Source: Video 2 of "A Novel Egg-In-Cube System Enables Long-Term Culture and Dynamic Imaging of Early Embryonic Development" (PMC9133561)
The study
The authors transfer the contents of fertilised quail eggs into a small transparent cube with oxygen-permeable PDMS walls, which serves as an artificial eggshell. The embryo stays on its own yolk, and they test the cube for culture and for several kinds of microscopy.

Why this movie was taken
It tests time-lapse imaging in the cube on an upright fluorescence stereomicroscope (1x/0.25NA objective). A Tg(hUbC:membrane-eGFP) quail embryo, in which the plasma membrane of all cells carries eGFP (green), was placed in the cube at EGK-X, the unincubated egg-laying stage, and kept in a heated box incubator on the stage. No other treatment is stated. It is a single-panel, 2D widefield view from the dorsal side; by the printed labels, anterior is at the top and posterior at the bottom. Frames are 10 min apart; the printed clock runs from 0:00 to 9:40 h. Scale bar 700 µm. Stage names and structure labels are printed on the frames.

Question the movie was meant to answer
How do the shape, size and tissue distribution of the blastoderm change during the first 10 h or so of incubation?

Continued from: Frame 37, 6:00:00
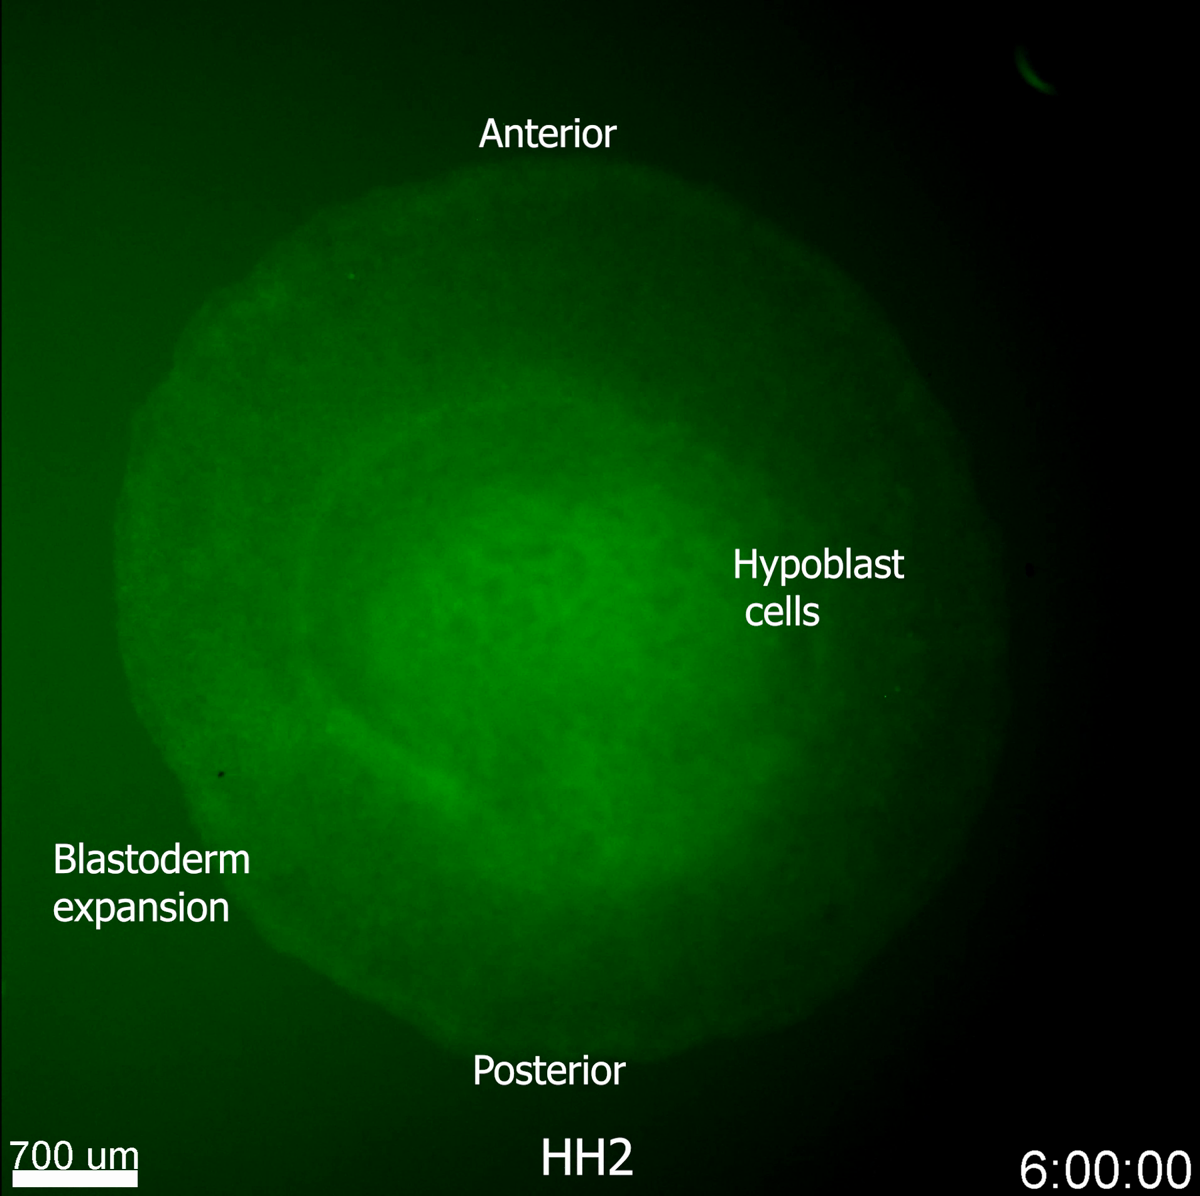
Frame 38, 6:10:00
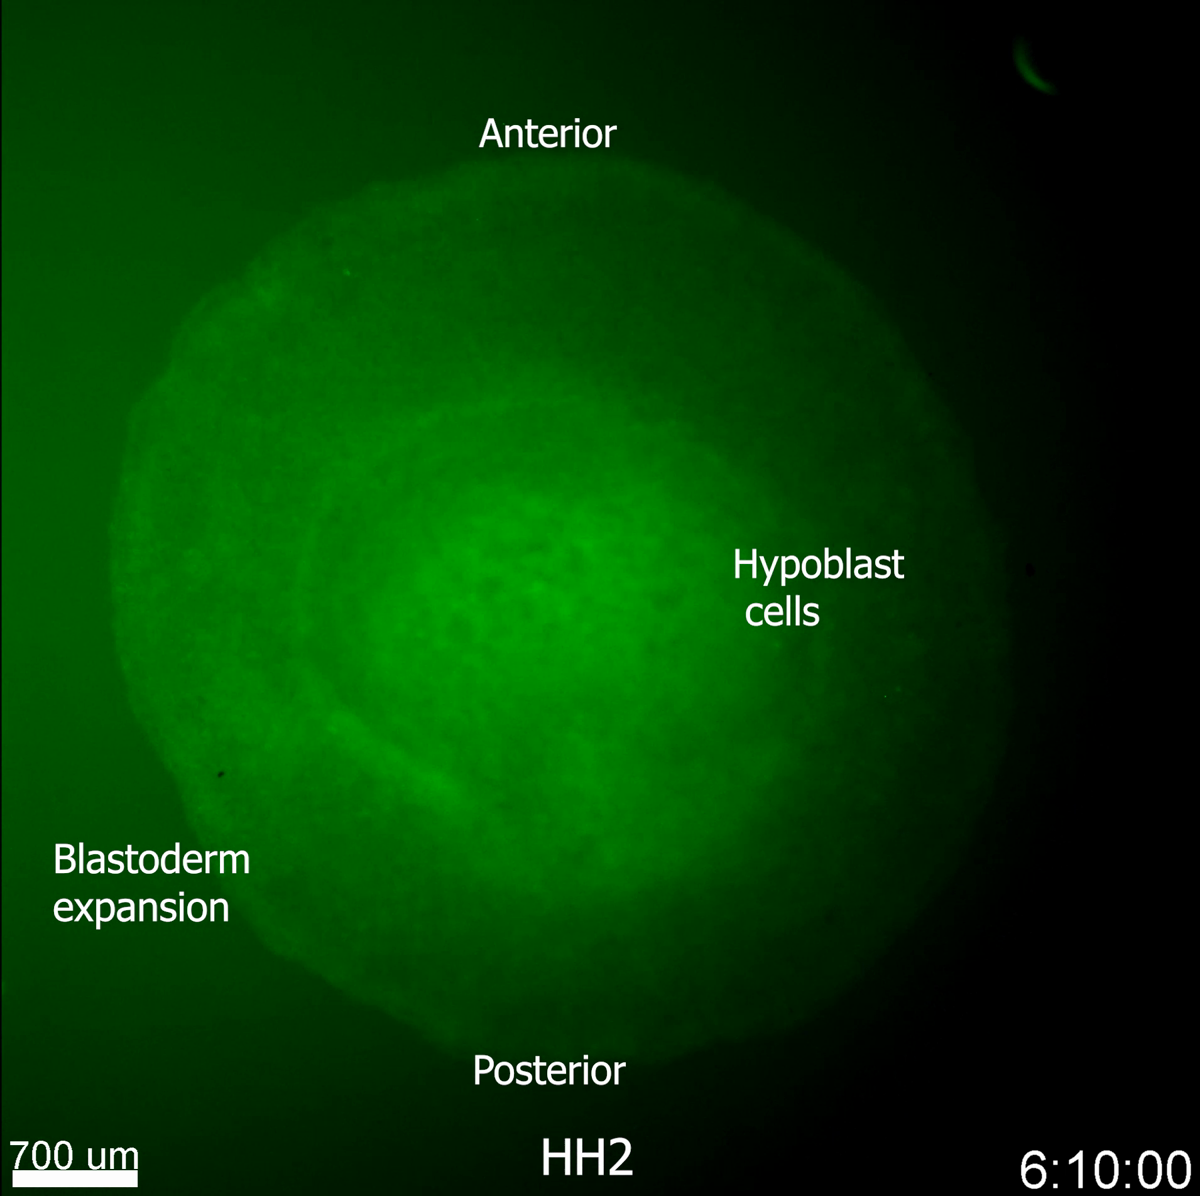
The blastoderm keeps spreading and its inner tissue keeps flowing, each by a small step in these 10 minutes. In the pellucida, midline tissue moves forward by about 20 µm, while the posterior-lateral tissue on both flanks moves inward by 10–15 µm and backward by a similar amount. The convergence toward the posterior midline therefore continues without a pause as the embryo enters HH2.

On the anterior-lateral side, the margin advances by about 25 µm, close to the earlier 2–2.4 µm/min. The area opaca tissue there, including a small bright speck that is probably a cell or cell cluster, moves outward by about 20 µm. The outer sheet is thus being carried along behind its edge, slightly more slowly than the edge itself, so it is also being stretched, rather than the disc extending only at the rim.

The central hypoblast-rich patch with its dark gaps and the oblique thickening keep their form as they move. They look brighter, but so does the bare yolk outside the disc, so this is not evidence of new cells or stronger eGFP expression. The midline wedge remains faint and broad; no rod-shaped streak can be distinguished yet.

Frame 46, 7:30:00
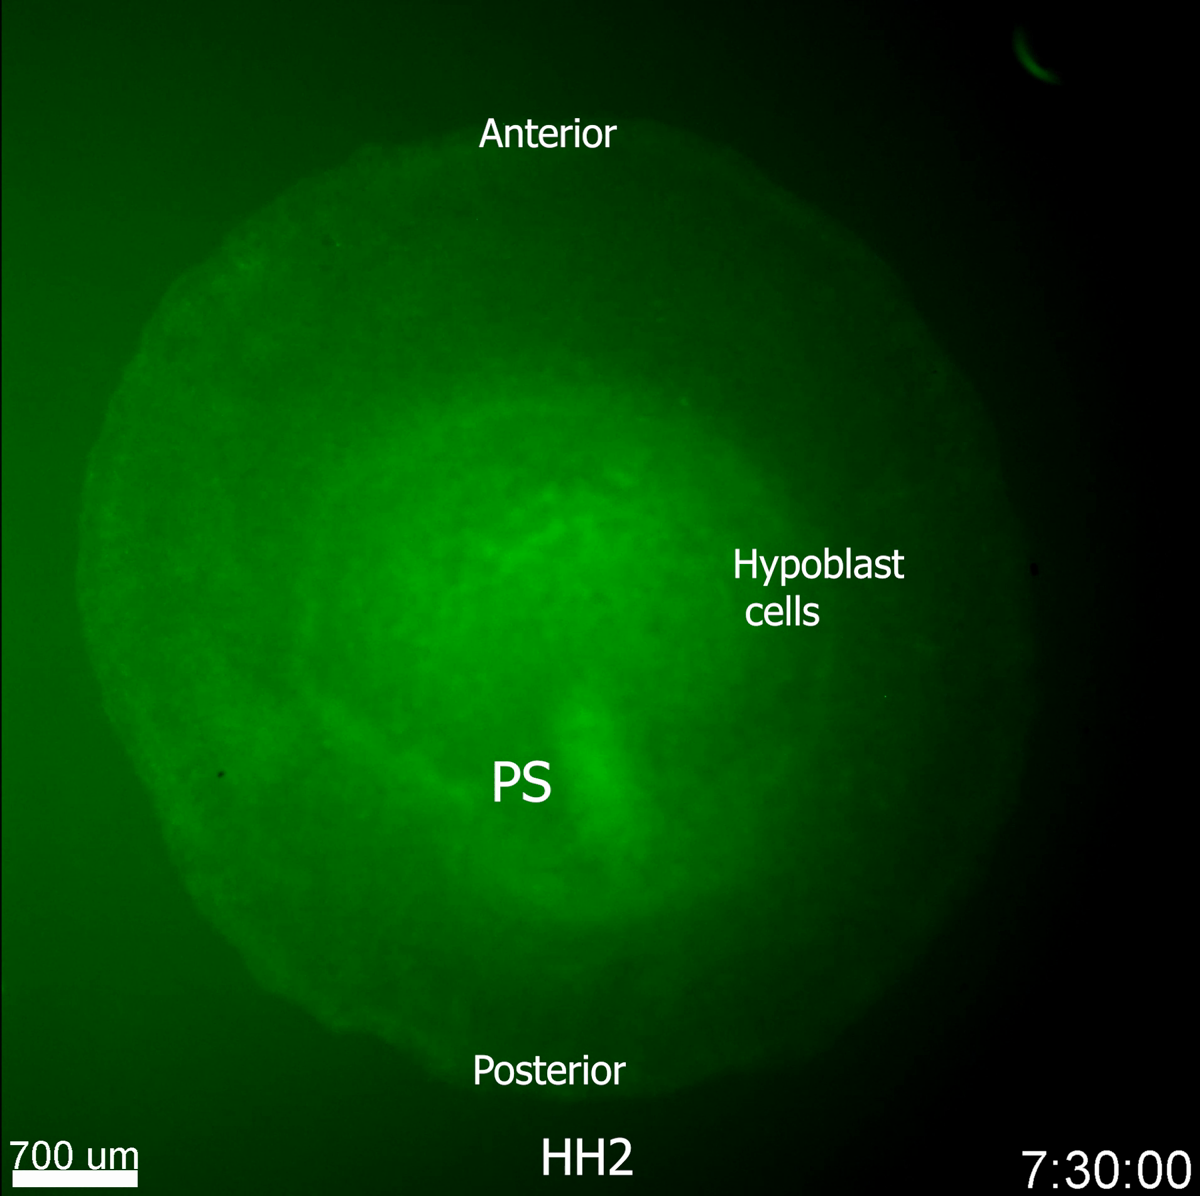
The embryo is now building its primitive streak: the faint posterior wedge condenses into a compact rod near the midline, about 0.8 mm long and 0.3 mm wide and slightly oblique. It sharpens mostly between 6:40 and 7:20, along much of its length at once. Its front also moves 0.15–0.2 mm forward, about as far as the tissue around it, so the young streak is carried by the flow rather than growing as a tip from the rim. Tissue on both flanks keeps moving toward it, at about 1.6 µm/min on the side with the oblique thickening and 1.1 µm/min on the other. In chick, epiblast cells intercalate toward the midline and some ingress; the convergence seen here probably stacks membrane in that way, but neither cell behaviour is resolved.

The oblique posterior-lateral thickening loses contrast as the streak appears. Its cells may be feeding the streak, although thinning or focus could also explain this.

In the central patch the dark gaps shrink and the dim surrounding band fills, consistent with hypoblast joining up and approaching the pellucida border. A short, dense oblique band appears there ahead of the streak, where the forward flow slows from about 2 to 1 µm/min, so crowding may help form it. The disc widens from about 5.1 to 5.45 mm, still near 2.2 µm/min per side, so streak formation does not slow spreading.

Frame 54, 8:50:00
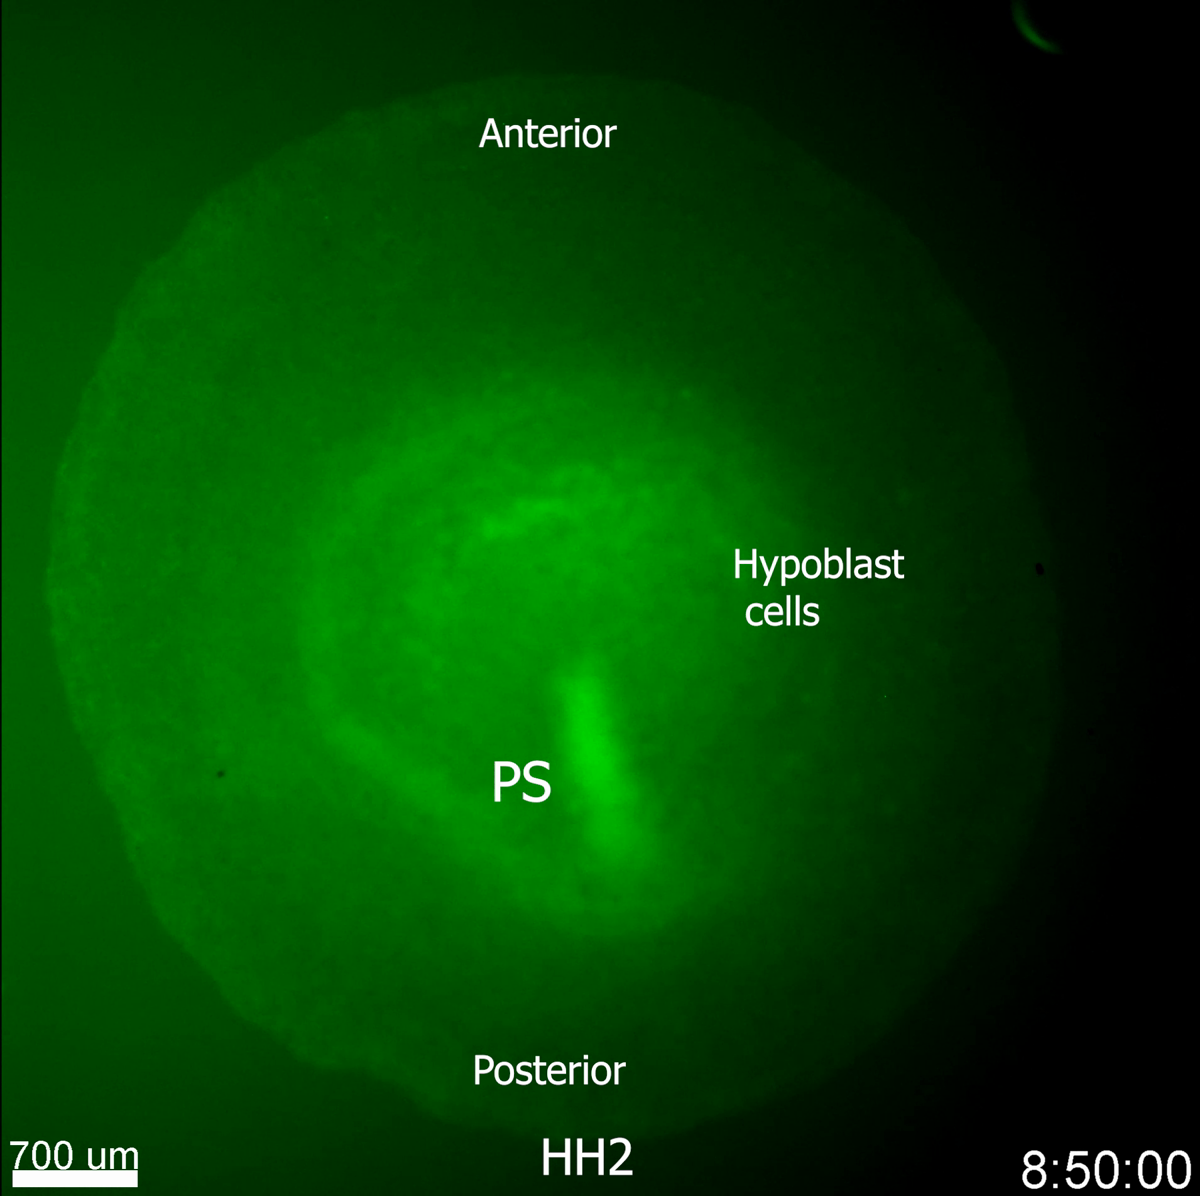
The embryo is lengthening and strengthening its primitive streak. The rod grows from about 0.8 to 1.1 mm long at both ends: its front advances about 0.12 mm, and its posterior part becomes more distinct as the tissue there moves backward by about 70 µm. Its width stays near 0.3 mm and its flanks sharpen. Tissue on both sides moves toward it at 1–1.5 µm/min while midline tissue moves forward at a similar speed, so converging from the sides and extending along the axis now go together, as in convergent extension. In chick, epiblast cells intercalate toward the midline and others ingress, which could also stack membrane and explain the stronger eGFP contrast, but neither is resolved here. The tissue beside the streak looks relatively dimmer, which fits its supplying cells, though focus could contribute. The whole flow is slower than before the streak appeared.

The oblique posterior-lateral thickening regains contrast and joins a lateral arc outlining the area pellucida. Tissue slides inward along it, yet it persists, so it is more probably a lasting border or marginal-zone thickening than a reservoir emptying into the streak. The central patch flattens into a more even sheet, except for the dense band ahead of the streak, perhaps a hypoblast ridge.

The disc widens from about 5.45 to 5.85 mm, with the pellucida nearly unchanged in size, so opaca spreading continues while the streak grows.

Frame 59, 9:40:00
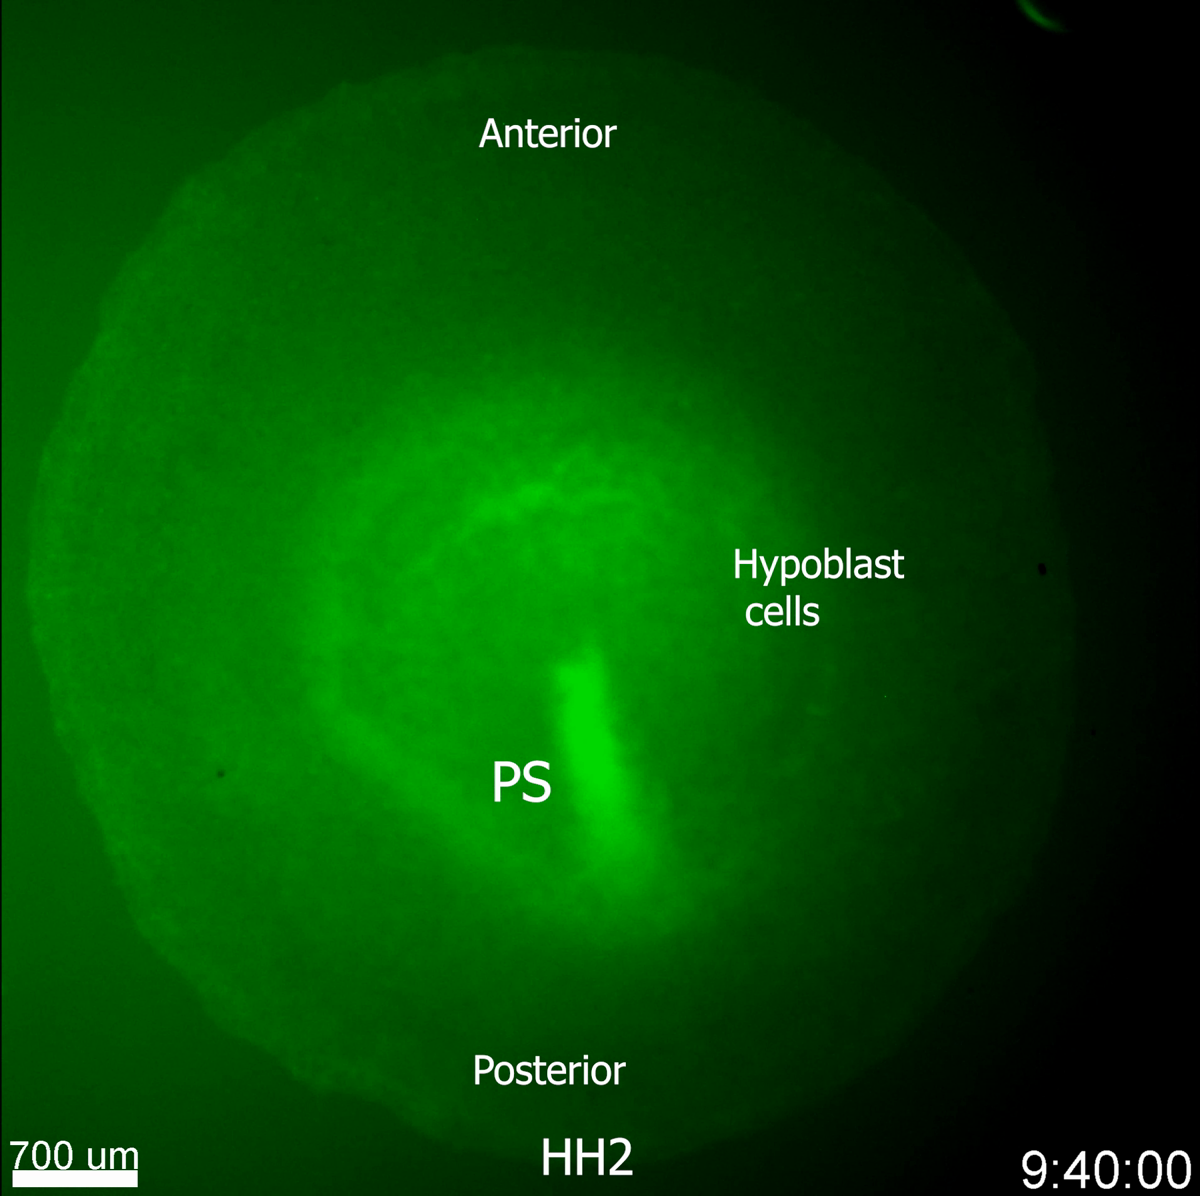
The embryo is strengthening its primitive streak while the deep tissue ahead of it reorganises. The streak lengthens from about 1.1 to 1.25 mm, with its front end advancing about 0.1 mm and its posterior part becoming more distinct. Its blunter front and its fuller posterior part probably reflect more cells crowding or stacking at the midline, but ingression is not resolved. Tissue still converges on it from both flanks, but at only 0.5–1 µm/min, and midline tissue moves forward at about 1 µm/min, less than half the speed before the streak formed. The large-scale flow is fading as the streak matures.

The dense band ahead of the streak lengthens laterally into an arc, shifting slightly anteriorly with the tissue around it, as the tissue behind it loses its mottling. This fits a hypoblast ridge: in chick, endoblast from the posterior displaces the hypoblast (PMC7511600), pushing it toward an anterior crescent. Folding or a focus change could look similar. The posterior-lateral thickening persists beside the growing streak, again favouring a lasting border.

The disc widens from about 5.85 to 6.1 mm, roughly 2.4 µm/min per side and slightly more anteriorly. Over 9 h 40 min its area has nearly tripled, mainly through the area opaca, while the pellucida established a midline axis.

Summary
The blastoderm does two jobs at once: its outer tissue spreads over the yolk while its inner tissue flows and builds a body axis. In chick, edge cells crawl on the vitelline membrane and pull the sheet outward. This movie shows the spreading, and opaca tissue carried behind the edge, but not the crawling or division. The disc begins nearly round, about 3.6 mm across, with a denser posterior arc. It spreads slowly at first, then by about 2–2.5 µm/min per side from 1:20, reaching roughly 6.1 mm at 9:40, mostly by widening the area opaca.

Within the pellucida, a counter-rotating flow starts near 1:40–2:20. Midline tissue moves forward and the flanks move backward and then inward, matching chick polonaise movements. It peaks at about 2.7 µm/min between 4:00 and 5:20 and falls to about 1 µm/min by 9:40. Membrane eGFP rises posteriorly by 2:40, then centrally by 4:00–5:20, partly because the flow carries tissue there; a joining hypoblast, crowding or focus may add. A faint midline wedge at about 6:00 sharpens into a primitive streak between 6:40 and 7:20 and lengthens from 0.8 to 1.25 mm by 9:40 while tissue converges on it. Meanwhile a dense arc forms ahead of it.

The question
The movie answers this clearly for size and for the pattern of tissue movement, less so for which layer moves. The blastoderm's area increases about 2.8-fold (0:00 versus 9:40). It stays nearly round, becoming about 6% longer anterior to posterior, though one edge is poorly lit. The pellucida grows far less; between 2:40 and 9:40 its posterior border extends backward by a few hundred micrometres. Dense tissue fills the pellucida from posterior to centre (2:40–6:00), and a streak is distinct by 7:30. Widefield signal cannot separate epiblast from hypoblast, or thickness from focus and illumination. One embryo gives no measure of variability.

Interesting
1. The counter-rotating flow starts about four hours before a faint wedge appears, is fastest before the streak sharpens, and fades as it matures. In chick, such flow also occurs before and during streak formation, but it may not be what makes the streak (PMC11087055). I am confident of the flow, not of its layer or cause. Light-sheet or two-photon tracking of mosaic-labelled epiblast and hypoblast, with Brachyury staining, would test this.

2. A dense arc forms about 0.9 mm ahead of the streak (7:10–9:40), in a region where forward-moving tissue had been slowing against a nearly still anterior pellucida. It could be crowded hypoblast, displaced by endoblast or by the flow, but a fold is possible. Confidence is low to moderate. Optical sections, hypoblast markers such as Cerberus or Hex, and dye-labelled hypoblast would distinguish these.

3. The posterior-lateral thickening stays stronger on one flank, tissue converges about one and a half times faster from that side, and the streak is tilted by roughly 10°. The marginal zone may be unequal, biasing tissue flow, but uneven illumination or embryo tilt could exaggerate all three. Confidence is low. Imaging rotated embryos, mapping Vg1 expression and measuring flow on each flank would test it.

